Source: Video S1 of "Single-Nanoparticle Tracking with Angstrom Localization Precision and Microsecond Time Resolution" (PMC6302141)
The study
The authors build a total internal reflection dark-field microscope with ring-shaped (axicon) laser illumination, measure how precisely it locates gold nanoparticles, and try it on a motor protein.

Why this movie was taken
It tests the system on kinesin-1, a two-headed motor, in vitro with no cells. One head of a purified human kinesin-1 heterodimer (S55C, biotinylated) carries a streptavidin-coated 40 nm gold nanoparticle. Pig-brain microtubules are fixed on glass; ATP is 10 µM, about 25 °C. The single grayscale panel shows 532 nm laser light scattered by the particle; the protein and microtubule are not labelled. The microtubule plus end is towards the top. Recorded at 10 µs per frame, replayed at 100 frames per second; the file may repeat or resample frames. Field 0.81 × 0.95 µm; no printed clock or scale bar.

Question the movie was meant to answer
How does the position of the particle on the kinesin head change over time at this time resolution?

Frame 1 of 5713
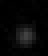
Kinesin-1 is a two-headed motor that walks toward the microtubule plus end, and here one head carries a 40 nm gold particle as a reporter. From other work, its heads alternate. ATP binding to the microtubule-bound front head docks that head's neck linker, which carries the detached partner forward to the next site. Each step advances the motor about 8 nm, and the labelled head moves about 16 nm every second step. At 10 µM ATP, well below saturation, the motor should spend tens of milliseconds waiting for nucleotide, thousands of 10 µs exposures. The gold should therefore show long dwells separated by very fast transitions, and its jitter may reveal whether the labelled head is bound or tethered and diffusing.

At present the particle lies close to the glass, within the shallow illumination, with most of the field still ahead of it toward the plus end. Its single compact scattering spot fits one particle, presumably held by kinesin on an unseen microtubule. The spot is diffraction-broadened to a few hundred nanometres, far wider than a step, so movement must be read from shifts of its centre. One frame cannot show whether the labelled head is leading, trailing, bound or detached, or whether the motor is walking.

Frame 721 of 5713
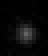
The kinesin carries its gold plus-endward along the microtubule. Averaged over neighbouring moments, the particle ends about 50 nm ahead of where it began and has stayed near there for roughly the last 200 frames. That equals about three 16 nm advances of the labelled head, or six 8 nm motor steps. Single positions scatter by 15 nm or so along the track, so no one transition stands out.

If each file frame were one exposure, only about 7 ms would have passed. Modelling fitted to gold-labelled human kinesin-1 gives an ATP-binding rate near 4.6 per µM per second, a wait of about 20 ms at 10 µM (PMC12108896). Several steps in 7 ms are therefore implausible. The file probably leaves out exposures, so its frame count gives only nominal times; stage drift is the other possible cause.

The gold also makes brief excursions of up to about 50 nm to the right of the track, usually while its scattering weakens, then returns. A particle swinging on its attachment could do this, whether the labelled head is detached or the streptavidin linkage swivels, but interference with background light could shift a dim spot's centre too.

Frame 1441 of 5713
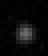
The kinesin dwells and then probably takes one more labelled-head advance. The gold's average position along the track stays within a few nanometres for most of the interval, then from about frame 1200 lies some 15-20 nm further plus-endward and remains there. That is the size expected for one 16 nm advance of the labelled head. Positions scatter by about 10-15 nm around each level, so the moment of stepping and any bound or detached state cannot be assigned.

The nominal 7 ms is short even for one wait at 10 µM ATP, again suggesting that the file omits exposures.

The particle's excursions are mostly sideways. It shifts about 10-30 nm to the right of the track, as seen facing the plus end, when its scattering weakens, and lies slightly left when it is brightest; position along the track does not follow brightness. In other gold-labelling studies the detached kinesin head fluctuates more and sits to the right, so a detached head is possible here. Linker swivelling and interference with background light remain alternatives.

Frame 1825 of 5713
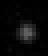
The kinesin advances again. The gold's average position rises by about 20 nm near frame 1500, holds, and rises by a similar amount near frame 1800, ending roughly 30-35 nm further plus-endward. Two advances of the labelled head, 16 nm each, would account for that, although scatter of 10-15 nm hides the transitions themselves. The nominal 4 ms is too short for two such advances at 10 µM ATP, so exposures are probably missing from the file.

The last position lies about 15 nm to the right of the track, within the usual sideways scatter. The scattering also weakens briefly more than once, to roughly half, and recovers. Those fades come with only modest rightward shifts of about 5-17 nm. Reversible changes suit a particle moving on a flexible attachment, perhaps on a detached head. A short tether might not lift the gold far enough to halve its scattering, so illumination fluctuation or interference may contribute.

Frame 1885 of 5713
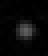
The kinesin shows no secure step over this short interval. Its gold instead makes a fast, reversible excursion, as expected of a particle on a flexible tether between steps. At one exposure per frame, the whole sequence takes 0.6 ms. Scattering falls to about half and then 40% at two sampled moments 0.1 ms apart, while the distorted spot lies 20-30 nm further right and about 40 nm plus-endward. It then recovers partly, swinging toward the minus end, before brightening fully. The motor has therefore not lost its particle.

Dimming and rightward displacement coincide, so a detached labelled head remains possible. Yet so deep a drop probably exceeds what a short tether's lift alone would cause, and interference with background light could contribute and bias the apparent position.

The gold ends roughly 30 nm plus-endward and 20 nm left of where it began. This could be the labelled head landing on a forward site, but jitter is just as large, and the average position has not moved; only a lasting new position would support a step.

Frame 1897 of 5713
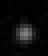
The kinesin has not held the forward position its gold reached in the last note, so that shift was most likely a fluctuation rather than the labelled head landing on a new site. At one exposure per frame, this interval lasts only 0.1-0.2 ms. The particle first dims slightly and edges toward the minus end. By the end it lies roughly 45 nm minus-endward and slightly left of where it began, and its scattering is about a third stronger.

That displacement is more than twice the 16 nm advance of one head, and it points the wrong way. Backsteps are rare in unloaded kinesin, so rebound on a flexible tether is the better reading. A free 40 nm sphere in water would diffuse some tens of nanometres in this time, and further if exposures were omitted, so swinging about its attachment could suffice. Brightening may bring the gold nearer the glass, although background interference could shift both brightness and apparent centre. Whether the labelled head is bound or detached remains unresolved.

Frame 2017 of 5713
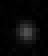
The kinesin again makes no secure step, and its gold fails to hold the minus-endward position of the last note, which favours tether rebound over a backstep. Counting one exposure per frame, this interval lasts 1.2 ms, and the average position along the track is unchanged, as expected of a motor between steps. Within a nominal 0.2 ms the scattering collapses to roughly 30% while the distorted spot leans right and plus-endward. It recovers by the next sampled moment to its brightest, slightly left, then hovers within about 20-30 nm, ending roughly 25 nm right and 25 nm plus-endward of where it began, at about 60% of its starting strength.

This deep fade leans the same way as the one a nominal 0.8 ms earlier. A detached, tethered head revisiting a preferred rightward position could produce that repeat. However, background light interfering with the gold's scattering would also pull a dim spot's apparent centre in a consistent direction, so the repeat does not yet prove detachment.

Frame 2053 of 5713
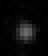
The kinesin makes no secure step. Its gold swings out and returns, ending within a few nanometres of its starting position along the track and about 1.4 times as bright, consistent with a motor between steps. It first brightens and shifts about 20 nm left and slightly plus-endward, then fades to about 60% of that strength as its elongated spot leans right and a few tens of nanometres minus-endward, before recovering.

Dimming accompanies a rightward lean again, but the axial lean is opposite to that of the deep fades. This suggests loose swinging along the track rather than one fixed docking position, although a dim, elongated spot also gives a less certain centre. A tethered, detached head or a swivelling linker could each do this, and interference between the gold's scattering and background light could contribute.

Each swing begins and ends within one sampling gap, nominally 0.1 ms, so the path between the positions is not seen.

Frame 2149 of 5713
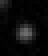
The labelled kinesin makes no secure step over this interval, nominally 1 ms, and its average position is nearly unchanged. Its gold ends about 15 nm behind its first position, within the jitter, after two fades to roughly 60-65% of its preceding strength. The first comes with little sideways shift and is followed by the brightest moment, about 20 nm to the left. The second leans right and toward the minus end. Bobbing on a flexible linker, illumination fluctuation or interference could explain the first fade, so head detachment remains unproven.

The new event is a second scatterer passing the field's edge, plus-endward and to the left. Within a nominal 0.1 ms it goes from a faint haze to almost twice the peak strength of the kinesin's own gold, and by the next sampled moment it has largely faded. That is far too fast for kinesin walking at 10 µM ATP. It is probably an unbound gold particle diffusing through the evanescent field, since a free 40 nm sphere would move about 50 nm along each axis in that time. The kinesin's own particle stays put, so the two are separate.

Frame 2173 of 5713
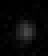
The kinesin keeps its gold and still makes no secure step. Its particle first shifts about 20 nm plus-endward at nearly unchanged brightness, then fades to roughly 60-65% and leans about 10 nm right while holding that forward shift. The axial change is close to one labelled-head step, but it is no larger than the jitter already seen and only returns the gold to its recent average position; this interval lasts a nominal 0.2 ms. The fade with a rightward lean fits another swing on a flexible tether without showing whether the head is detached.

The second scatterer, already fading, is gone by the next sampled moment, a nominal 0.1 ms later, while the kinesin's gold stays. That supports an unbound particle passing through rather than another motor on the track. It probably left both sideways and upward out of the evanescent field, and the interval may be longer than the frame count suggests if exposures are missing.

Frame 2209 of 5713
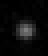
The kinesin keeps its gold on the same stretch of microtubule and makes no secure step over this nominal 0.4 ms. The particle almost doubles in scattering and shifts about 15 nm left by the first sampled moment. It then fades again as it leans right and slightly plus-endward, before recovering through an intermediate level. It ends about 15 nm plus-endward and slightly left of its start, within the jitter.

The dim states favour the right and the bright states lie further left. This repeat suggests that the gold swings sideways and away from the glass together, probably on a flexible attachment. A detached labelled head would allow that, but so would a swivelling linker or background interference. The modest plus-endward offset from the last note has not reversed, yet only a much longer hold would distinguish a 16 nm head advance from tether motion.

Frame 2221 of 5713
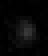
The kinesin still makes no secure step, and its gold drops into another deep fade with a rightward lean, within a nominal 0.1 ms. Scattering falls to roughly 40% while the apparent centre moves about 10 nm right and 15-20 nm toward the minus end. The modest plus-endward offset of the last two notes is therefore not clearly held, so it probably was not a labelled-head step.

The link between dimming and rightward swing recurs, compatible with a detached head or swivelling linker. However, if the evanescent field decays over about 100 nm, lift alone would have to be near 90 nm, too far for a short tether. The dim spot is also stretched along the track by about a third, yet a free 40 nm sphere would diffuse only about 15 nm along one axis in 10 µs, so motion blur cannot explain that. Background interference and noise probably contribute, making this position less trustworthy.

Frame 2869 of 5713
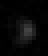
The kinesin gains ground again: beneath repeated swings, the gold's average position moves about 20-25 nm plus-endward and keeps it. Most of the gain comes soon after frame 2300, and the new level then holds for some hundreds of frames. One or two labelled-head advances would account for it, although the steps are not separately visible. The frame count gives about 6.5 ms, but the earlier advances already make that a nominal time.

This stretch also has the most frequent deep fades so far. The particle repeatedly drops to about half or less of its usual scattering, each time leaning right, by up to about 50 nm, and usually recovers by the next sampled moment; when brightest it lies slightly left. Gold revisiting a preferred side could be a tethered, detached head, but linker motion and background interference remain possible.

Just before the end a second scatterer flashes at the plus-endward left edge of the field, brighter than the kinesin's gold, and is gone within a sampled moment. It is probably another unbound gold particle diffusing past, because the kinesin's gold stays on its track.

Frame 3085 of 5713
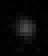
The kinesin carries its labelled head further forward here and holds the gain. The gold recovers from a dim rightward position and wavers along the track. Then, near frame 2950, it moves roughly 25-30 nm plus-endward and, apart from one brief return during a fade, stays within about 10 nm of the new level to the end, with little sideways scatter. The size exceeds one 16 nm labelled-head advance, so two advances or one plus tether motion are possible.

From other work, a detached head that lands on its next site should both advance and fluctuate less, so the steadier forward stretch resembles a landing. Its jitter is still much larger than the measuring error, however, so a run of similar tether positions is not excluded.

Scattering still rises and falls two-fold. The clearest fade again comes with a lean to the right, while the brighter moments lie left, so the sideways link persists without saying whether the head is bound.

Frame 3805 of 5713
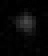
The kinesin keeps walking plus-endward: the gold's average position ends about 50 nm ahead of where it began, with little net sideways shift. A rise of roughly 20-30 nm comes near frame 3150, after which the gold stays around one level for about 400 frames before moving on by a further 20-40 nm. Brief dips back toward the starting position occur, but none lasts, so they do not undo the earlier advance. Three labelled-head advances of 16 nm would match the total; they are implausible within the nominal 7 ms at 10 µM ATP, so exposures are probably missing.

The most forward positions, 30-50 nm ahead of the average shortly before the end, fall within a brief excursion. The spot is then dimmer and less regular, so its centre is less reliable.

Scattering fades repeatedly, usually with a lean of about 10-60 nm to the right, and peaks slightly left. A swinging particle or interference could link the two, and neither identifies a detached head.

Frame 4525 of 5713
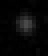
The kinesin gives up the most extreme forward reading of the last note but goes on advancing. The gold first returns from its excursion, about 30 nm toward the minus end and briefly well to the right. Its average position then creeps from that level to about 30 nm further plus-endward, most of it before and around frame 4300, and holds for the remaining 200 frames. About two labelled-head advances would account for the gain. Scatter of some 15 nm along the track hides any single transition, so steps cannot be counted.

So steady a gain is far too fast for 10 µM ATP if the file's nominal 45 ms since the start is taken literally, which again points to omitted exposures, or to drift of the stage.

Scattering continues to fall and recover, and the fades again mostly lean right by 10-50 nm while bright moments lie left. One deep fade brings almost no sideways shift. Lift, linker motion and interference remain possible causes.

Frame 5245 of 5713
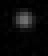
The kinesin walks on, and its gold gains about 55-60 nm plus-endward over this interval, between three and four labelled-head advances of 16 nm. The gain is spread out rather than made in one move. Near its end comes the quietest stretch: from about frame 4950 to 5090 the gold stays near one level, scattering by only 5-10 nm along the track, and then shifts some 15-20 nm forward and remains there. That resembles a bound labelled head followed by one 16 nm advance, and is the best candidate step here.

The gold also fades and swings up to about 40 nm right several times, then returns. In other gold-labelling studies the rear head detaches, sits to the right, then lands ahead once its partner binds ATP. Here the rightward excursions are brief and are not regularly followed by a forward move, so that order is not established.

The gold ends brighter than it began and slightly left. Several advances this quickly would be unlikely at 10 µM ATP unless the file omits exposures and more time has passed than the frame count suggests.

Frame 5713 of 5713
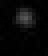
The kinesin keeps the forward ground gained in the last note and adds to it. The gold stays near that level at first, then near frame 5390 moves roughly 25 nm plus-endward and holds there for the rest of the movie, apart from a last few samples slightly further ahead. That exceeds one 16 nm labelled-head advance but is less than two; one advance plus tether motion is the simplest reading, because scatter of about 10 nm still blurs the transition. It ends about 30% dimmer than at the start of this interval.

The deeper fades, to between a third and a half, again lean 20-30 nm right without undoing the forward shift. This fits a particle still swinging on its attachment, perhaps with the labelled head detached, although interference could skew the dim spots.

Over the movie the gold has moved persistently plus-endward, by far more than the few 8 nm motor steps expected in 57 ms at 10 µM ATP. Kinesin walking at its normal slow pace across exposures missing from the file is the likeliest explanation; stage drift is not excluded.

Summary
Kinesin-1 walks toward the microtubule plus end by alternating its heads. ATP binding to the bound front head carries the detached partner forward, moving the motor 8 nm and the labelled head 16 nm. Here the motor kept its gold and carried it persistently plus-endward. Averaged over neighbouring samples, the particle was about 50 nm ahead of its start at frame 721, 105 nm at frame 2173, 165 nm at frame 3085, 250 nm at frame 4525 and 330 nm at the end, a nearly even 55-60 nm per thousand frames.

The whole advance equals about 20 labelled-head steps. In the nominal 57 ms it would require over 5 µm/s, several times kinesin's top speed. Modelling fitted to gold-labelled human kinesin-1 gives an ATP wait of about 20 ms at 10 µM (PMC12108896), so such a run should take a second or more. The file has therefore probably omitted exposures, and its frame count does not give waiting times. Stage drift is not excluded. In the companion movie, a 30 nm particle at 50 µs per frame advances about 95 nm in 0.26 s, a speed kinesin can reach.

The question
Partly. The particle's position changes as fluctuation superimposed on net plus-end movement. It scatters by about 13 nm along the track, several times the 1-3 nm fitting error, and one sampled position barely predicts the next, ten frames later. Over frames 1801-2241 the average hardly moves, while closely spaced samples show quick swings and fades.

The movie does not clearly resolve the steps in this sampling. Plateaus can be drawn, but a smooth ramp with the same jitter yields as many. The best candidates are the quiet stretch near frames 4950-5090 with the shift after it, and the rises near frames 1200 and 5390. The companion movie, with about half the jitter, shows clearer dwells. Bound and detached states of the labelled head cannot be assigned reliably here. Fitting the spot centre in every original exposure is needed.

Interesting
1. Fades of the gold almost always come with a lean to the right, averaging about 20 nm, and the brightest moments lie about 14 nm left; position along the track does not follow brightness. The link persists over the whole 330 nm, so it travels with the particle. A detached head swinging right and up could do this, but dim spots are also broader along the track and keep a faint fringe on their left, which a simply lifted particle should not show, so interference is a strong alternative. Confidence: high in the link, low in the cause. Test: compare motors locked with AMP-PNP, gold fixed directly to microtubules, and simultaneous laser-power recording.

2. The gold advances about 330 nm with only 15-25 nm net sideways change, in keeping with kinesin-1 following a single protofilament, as established elsewhere (PMC6978368). Confidence: moderate, because protofilament spacing is only about 5 nm and drift is possible. Test: three-dimensional tracking with a fixed gold fiducial, on microtubules of known protofilament number.

3. The gold sometimes moves about 45 nm minus-endward (frames 1885-1897), then forward again, without changing its average position. This is probably linker motion rather than backstepping. Confidence: moderate. Test: a shorter, stiffer linkage and varied ATP; linker excursions should shrink with stiffness, whereas ATP-dependent backsteps should change with nucleotide.

